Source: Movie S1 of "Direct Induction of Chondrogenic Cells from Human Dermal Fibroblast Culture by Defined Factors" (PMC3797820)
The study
The authors introduce two reprogramming factors (c-MYC, KLF4) and one cartilage-related factor (SOX9) into cultured human dermal fibroblasts from neonatal foreskin, and test whether the cells take on features of cartilage cells (chondrocytes).

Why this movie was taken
To follow a culture over time and trace cells back to their origin. The fibroblasts carried a lentiviral COL11A2 promoter/enhancer reporter (EGFP plus puromycin resistance, designed to be active in chondrocytes), were nucleofected with Slc7a1 (a receptor for the retrovirus), transduced with retroviral c-MYC, KLF4 and SOX9, then replated in a well of a 6-well plate. No puromycin was added, so there was no drug selection. This is the phase-contrast channel, a single greyscale panel; the GFP signal is in a companion movie and is not visible here. Images were taken every 8 h for 14 consecutive days (42 frames). No clock or scale bar is visible in the frames supplied; the scale of this file is not stated.

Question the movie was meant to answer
How do cell number, shape and arrangement change in the culture after transduction, if at all, and when and where?

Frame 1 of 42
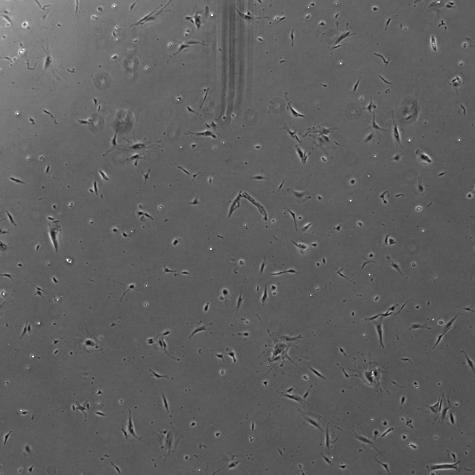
The culture consists of human dermal fibroblasts, mesenchymal cells that normally anchor to the substrate through focal adhesions, stretch along actin stress fibres, crawl, divide, and secrete a matrix rich in type I collagen. Retroviruses have given some of them c-MYC, which drives growth and division, KLF4, which in other systems helps loosen the existing cell identity, and SOX9, the transcription factor that switches on cartilage genes such as COL2A1 and COL11A2. Uptake is probably uneven, so factor dose and combination should differ from cell to cell. Because no puromycin is present, any cell that changes must emerge among unconverted neighbours, and the movie can ask whether it does so as a spreading clone.

At present the population is sparse and still fibroblastic. Most attached cells are spindles or have a few tapering processes, they lie in no common direction, and wide bare substrate separates them, leaving ample room to proliferate. Small, round, refractile bodies among them are probably poorly attached or dying cells and fragments left by nucleofection, infection and replating, though some could be mitotic. A few spiky clusters may be cells that settled together. No cobblestone-like patch or compact nodule is present, and phase contrast cannot show which cells carry the factors.

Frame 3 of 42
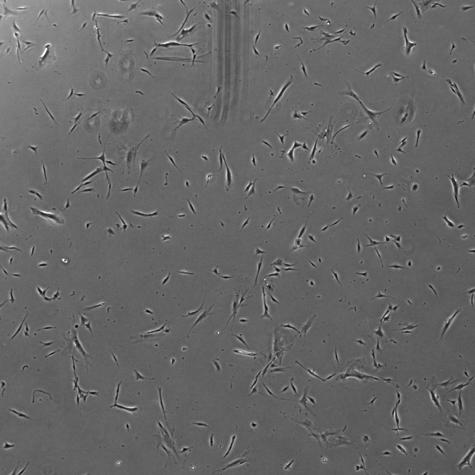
Over these 16 hours the fibroblasts are recovering from replating: they grip the plastic, spread and start to crawl. Many of the small round bodies present at the start are gone, while more cells are thin spindles with drawn-out tips. Some of those bodies were therefore probably living cells that had not yet spread, though others may have detached and been lost. Integrin adhesions pulling on actin stress fibres would produce this lengthening.

The cells also rearrange quickly. Several now touch end to end in chains or branching groups, and one spiky cluster has opened into a long, stretched array, as expected if clumped cells are pulling outward. Individual cells move too far in 8 hours to be followed reliably.

Attached cells look somewhat more numerous, but late spreading, immigration and division could all contribute, so c-MYC-driven growth cannot be inferred yet. All still look fibroblastic, with no compact polygonal patch, and bare substrate remains plentiful.

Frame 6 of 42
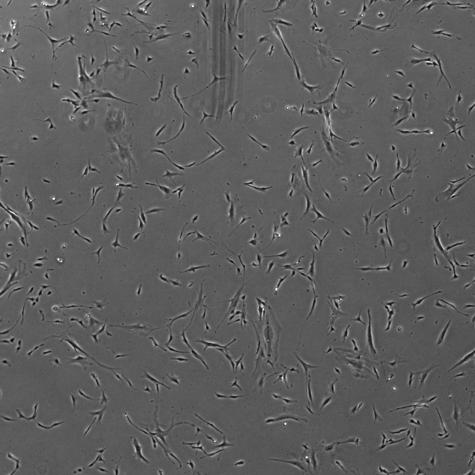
The culture is now probably growing by division as well as by spreading. Over these 24 hours attached cells have become moderately more numerous, and many short spindles lie in pairs or small loose groups, as recent daughters would. c-MYC could be pushing this growth, but neonatal fibroblasts with free space and serum also divide quickly, and migration could bring pairs together. Phase contrast at 8 h intervals rarely lets a division be followed. The companion reporter channel offers one candidate: a single short spindle below and beside a large spiky cell in the upper left quarter carries faint COL11A2-reporter signal at 32 h, and at 40 h the signal lies over what is probably a pair.

Contacts between cells remain temporary. A star-shaped group broke up within 8 hours, and other chains and clusters formed elsewhere, so the cells are still motile mesenchymal cells rather than a cohesive colony. The spiky clusters therefore need not be clumps left from plating.

Two behaviours coexist: small, mobile spindles, and a few very large, flat, faint cells that stay near the same place for a day or more. The large ones may be strongly adherent, stressed or senescent; their factor content is unknown. No polygonal patch or nodule has appeared.

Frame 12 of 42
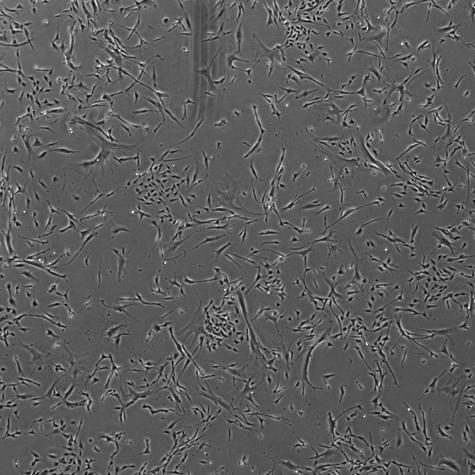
A subset of cells has begun to form colonies, growing faster than the general rise in cell number. Beside the large, spiky cell in the upper left quarter, a knot of about four short cells becomes some ten, then twenty, and now roughly sixty in 40 hours. That implies doubling about every 10 hours, fast for dermal fibroblasts and consistent with c-MYC drive. Division is probably the main source, because in the companion channel faint COL11A2-reporter signal already marks the four-cell knot and then spreads with its cells, while nearly all neighbours lack it; some recruitment cannot be excluded.

These cells are short and plump with few long processes, and they stay together where earlier groups dispersed within 8 hours. Weaker stress fibres, reduced motility or stronger cell contacts could each explain this. c-MYC alone shortens pig embryonic fibroblasts into short-spindle or polygonal cells (PMC6338791), so KLF4 and SOX9 need not be responsible for the shape. A tighter patch near the centre grew from two neighbouring small groups, so it may not be a single clone.

Most surrounding cells are still spindles, so the change is local, as uneven factor uptake would predict. Shape alone cannot show cartilage identity: the central patch looks similar yet shows no reporter signal above its surroundings. Fast-growing, partly transformed fibroblasts could look like this.

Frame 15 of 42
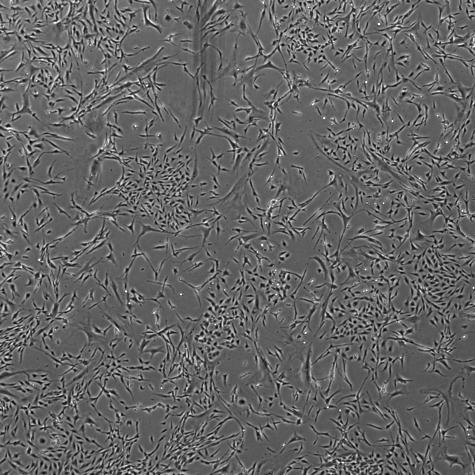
Colony growth is now happening at several sites, and the colonies stay distinct while the whole culture fills. Over 24 hours the colony beside the large spiky cell grows from about sixty to perhaps 150 or more short cells. That is a doubling roughly every 18 hours, slower than the 10 hours seen before. Its cells have carried the COL11A2 reporter signal since the first knot in the companion channel, so the slowing more likely reflects longer cell cycles, cell loss or dispersal than an end to recruitment. In the lower right quarter, two loose groups become broad patches of short, plump cells whose edges now nearly meet, so neighbouring colonies may soon mix lineages.

Cohesion is limited. The tight central patch has loosened and spread, and gaps separate its cells, which argues against firm epithelial-type junctions; slow dispersal of daughters may be enough to keep colonies together.

Spindles have also multiplied, and in places they run in parallel streams or curve along colony edges, as crowded fibroblasts do through contact guidance. Some growth is therefore general, while the short shape remains local. No nodule has formed, and phase contrast does not test cartilage identity.

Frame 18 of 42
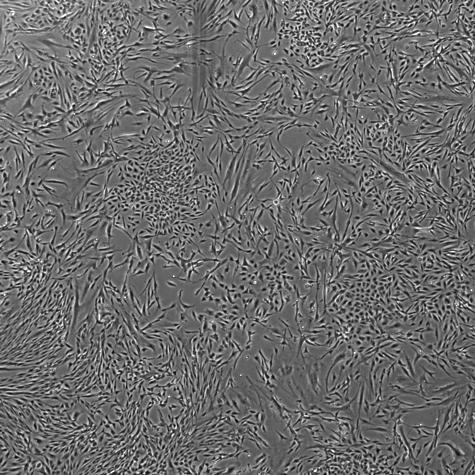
The culture is filling rapidly, and crowding now separates two ways of packing. Beside the large spiky cell, the colony roughly doubles in these 24 hours to some 300 or more short cells, by rough count. It widens only modestly, so its core becomes denser: division is outpacing dispersal. Its cells have no common direction, and elongated neighbours bend around its margin. The similar colony at the top has also tightened.

In the lower left, by contrast, spindles have multiplied into a dense field of parallel, curving streams. Elongated fibroblasts align this way when they collide and steer along one another. Since this field also filled quickly, rapid growth and shortening look separable. Factor dose could still set both, because c-MYC alone can shorten fibroblasts in other work (PMC6338791): these spindles may carry less of it, lack a partner factor, or have simply divided and moved in as untransduced fibroblasts.

The lower-right patches have merged, so shape no longer marks their boundary or lineage. No nodule is evident, and crowding alone could compact the cells, leaving cartilage identity open.

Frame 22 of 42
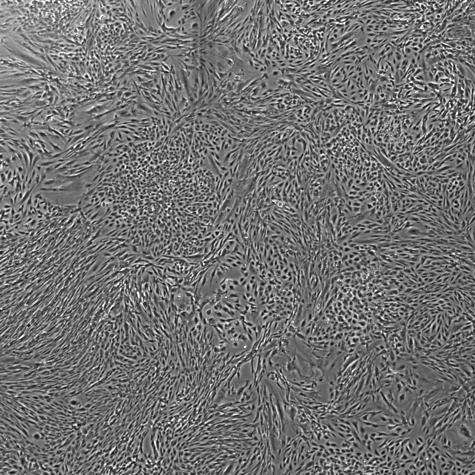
The culture closes into a near-confluent sheet over these 32 hours, and the two cell shapes persist side by side. Spindle streams thicken and spread from the lower left toward the middle, filling most open substrate, as expected when dividing fibroblasts collide and align. Many remaining smooth patches contain large, flat, faint cells that the streams bend around, so some apparent gaps are probably occupied.

The colony beside the large spiky cell widens and may again have roughly doubled, but individual cells can no longer be counted reliably. Its short cells keep no common direction, and spindles wrap its margin.

South of it, a central patch stays short and plump although its cells are spaced more widely than the neighbouring spindles. This weakens my earlier suggestion that crowding alone could explain the compact shape; a cell-intrinsic difference, perhaps in factor dose, is more likely. Spindle bands now confine this patch, including a diagonal cord that formed along its lower side. No discrete nodule is evident.

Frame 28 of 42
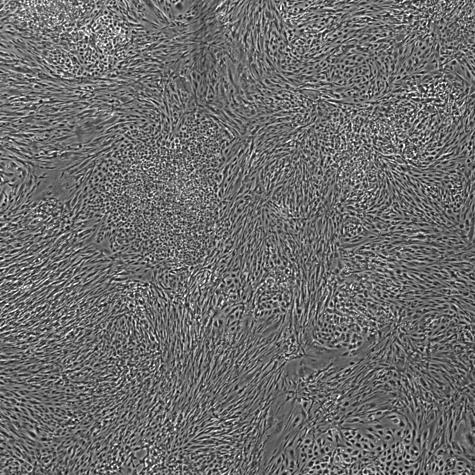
The culture is now confluent, yet its cells keep packing closer, most strongly in the colony beside the large spiky cell. Over 48 hours this colony still expands, its footprint growing by a third to a half, while its short cells also become smaller and closer, until the core is a fine, bright mosaic. Division therefore probably continues despite contact, as c-MYC could drive, supplying both a wider margin and a denser core. The brightness suggests rounder or thicker cells, and perhaps some layering, although rounded dying cells would also look bright.

Spindles thicken around it. Between this colony and the one at the top left, loosely oriented cells become parallel streams that curve past both margins, consistent with crowded cells aligning around the colonies.

The central patch behaves differently: spindles fill much of it, leaving small islands of plump cells, and its diagonal cord merges into a broad stream. I earlier favoured an intrinsic difference there, but its compact shape is evidently not secure; invasion or elongation of its own cells could explain the loss. At the bottom right, by contrast, plump polygonal cells remain well spaced, so crowding is not required for that shape.

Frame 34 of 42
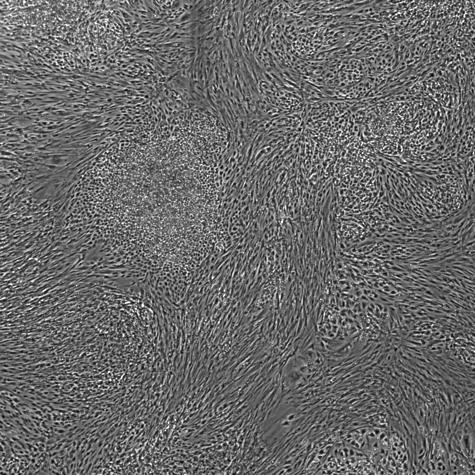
The main colony is now probably thickening as well as packing its cells closer. Over these 48 hours its short cells shrink into a fine grain, and in the last 16 hours the central cells lose clear outlines while a ring of distinct small cells remains around them. Continued division in a confined area would pile cells into layers, and SOX9-driven matrix could add bulk; focus or accumulating dead cells could also blur the core. It is not yet a discrete nodule.

The colony's left margin sharpens as spindles straighten into a tight stream along it, suggesting that the two populations sort or press against each other rather than mix. Streams also close over much of the ground held by large flat cells.

Elsewhere fates diverge. Spindles replace most remaining plump islands in the central patch, whereas polygonal cells at the bottom right persist, still well spaced, inside a curved spindle border. Compact shape therefore seems durable in some groups but not others, perhaps reflecting different factor doses.

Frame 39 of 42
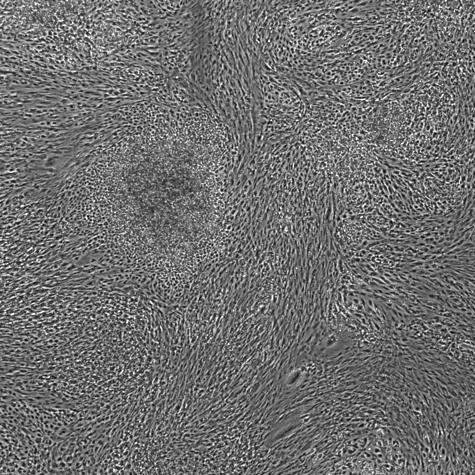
The main colony is now building a thick core, probably several cell layers deep. Over these 40 hours scattered dense patches appear at its centre, join and spread outward until separate cells can no longer be made out, while its outer boundary hardly moves. Because the surrounding ring of small cells stays sharp, a simple loss of focus is unlikely. Division within spindle-bound ground would push cells upward. The mass resembles an early nodule, and SOX9-driven matrix may add to it, but phase contrast cannot separate matrix from stacked or dying cells.

A similar, weaker dense centre forms in the upper-right colony and perhaps in the one at the top left, so thickening seems to follow compaction wherever short cells pack tightly.

The well-spaced polygonal cells at the bottom right, which I called durable, now lose ground: spindles narrow their patch, and the similar group above it is largely replaced. Compact shape thus lasts best in dense colonies, through mutual contact or higher factor dose.

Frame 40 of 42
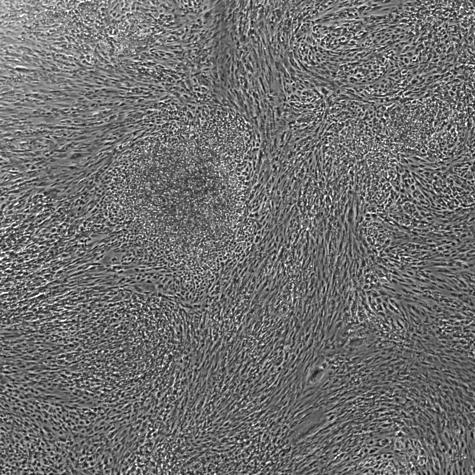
The culture keeps its architecture over these 8 hours: a thick, crowded colony held among aligned spindle streams. The colony, the streams and the large flat cells are displaced together by the same amount, so the field of view moved and the cells did not migrate as a sheet. Once that is allowed for, the main colony's dense core and spindle-bound margin are about the same size, so thickening is slow compared with one interval.

The core looks a little less uniformly dark and more granular, but lighting and perhaps focus also changed, so this shows neither loosening nor cell death. Its persistence through the shift still favours real cell layering, without showing cartilage matrix.

To the left of the colony, the smooth ground held by large flat cells is smaller and more crossed by spindles, probably continuing the earlier overgrowth. In the lower right the comparable ground changes too little, given the softer image, to count as overgrowth.

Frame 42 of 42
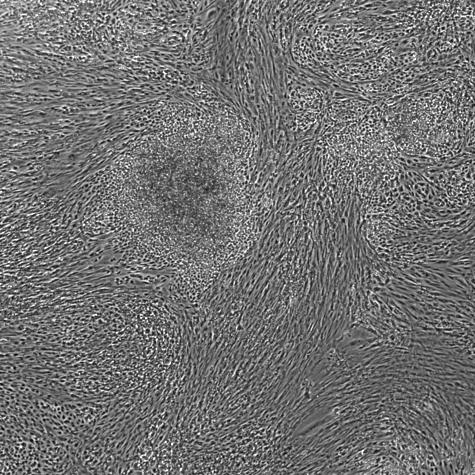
The short-cell colonies keep packing and thickening over these last 16 hours while the spindle streams hold their ground. The main colony's dense core spreads further and deepens, and the fine, crowded texture around it reaches closer to the right margin and lower tip, although the outer boundary barely moves. Division in confined ground, probably c-MYC-driven, would produce this. The upper-right colony keeps its own small dense centre, and a compact island beside it stands out more sharply between streams, so thickening is not unique to one colony. Sharper focus may exaggerate these contrasts.

In the lower right, smooth ground around the large flat cells persists and looks clearer, so these cells still hold space within a crowded sheet; a refractile body there shrinks, perhaps a retracting or dying cell. Left of the main colony, spindles still cross most of the comparable ground.

The movie thus ends with dense, nodule-like colonies among aligned fibroblast-like cells, without selection. In the companion channel the COL11A2 reporter is strong throughout the main colony but near background in the upper-right one, so dense packing and reporter activity are separable. Uneven factor dose could explain this mixture, but cartilage identity still needs matrix tests.

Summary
Human dermal fibroblasts given c-MYC, KLF4 and SOX9, probably in uneven doses, filled their dish and sorted into two arrangements. At 0 h, sparse spindles were settling on bare plastic. By about 40 h they were more numerous, but their groups still dispersed within 8 h. By 88 h some short, plump cells stayed together as colonies. The main colony grew from about four cells at 48 h to sixty by 88 h, then to over 300 by 136 h, mostly through division, with its doubling time lengthening from about 10 h to 18 h or more.

At 168 h the culture was nearly confluent, with colliding spindles aligned in streams that bent around colonies. The main colony's footprint still grew by a third to a half by 216 h, then only about 17% more by 264 h, as its cells packed more tightly. From about 264 h its core lost cell outlines, probably as cells layered, and by 304 h a second colony had a small dense centre. c-MYC probably drove the growth and could also have shortened the cells, as it does alone in pig embryonic fibroblasts (PMC6338791); the roles of KLF4 and SOX9 cannot be separated here. Less dense plump patches were mostly replaced by spindles.

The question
The movie answers this partly. Number, shape and arrangement all change. Cells multiply from sparse to near-confluent between frames 1 and 22. Short cells gather locally by frame 12, most clearly beside the large spiky cell in the upper left quarter, and also at the top and near the centre. Frame 22 shows both packings side by side; frames 34 to 42 show dense, nodule-like thickening in the main colony and, from frame 39, in the upper-right one. Elsewhere aligned spindles dominate.

Phase contrast alone cannot prove origin: most cells cannot be followed at 8 h intervals, and groups merged. The companion COL11A2-reporter channel helps for the main colony. Its faint signal can be followed back from four cells (48 h) to a probable pair (40 h) and a single short spindle (16 to 32 h), so a largely clonal origin is likely. The reporter grows strong there, stays near background in the upper-right dense colony and central patch, and is weak in some cells near the top right. Without an untransduced control, the changes cannot be attributed to the factors, and a promoter reporter does not establish cartilage matrix.

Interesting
1. Plump shape is lost in loose patches but kept in dense colonies. The central patch (frames 22 to 34) and the bottom-right polygonal patch (frames 34 to 42) give way to spindles. Mutual contact or higher factor dose may stabilise the shape; invasion could also explain the loss. The replacement is fairly sure, the cause unsure. Test with sparse labelling, faster imaging and replating at set densities.

2. The main colony keeps thickening as its spread slows (frames 28 to 42): between frames 34 and 39 its footprint grows only about 7% while a dense core spreads. The upper-right colony thickens with little reporter signal, so thickening need not mean reporter activation. Aligned spindles may confine the main colony and force layering, or its cells may cohere. The slowing is fairly sure, confinement a guess. Test by ablating the surrounding stream, with confocal depth, EdU, death and matrix staining.

3. A few large, flat cells hold ground as streams bend around them. Spindles later cross much of this ground left of the main colony, but smooth areas persist in the lower right at frame 42. These cells may be senescent or strongly adherent. Their persistence is moderately sure, senescence a guess. Test with beta-galactosidase, p21 and factor staining.

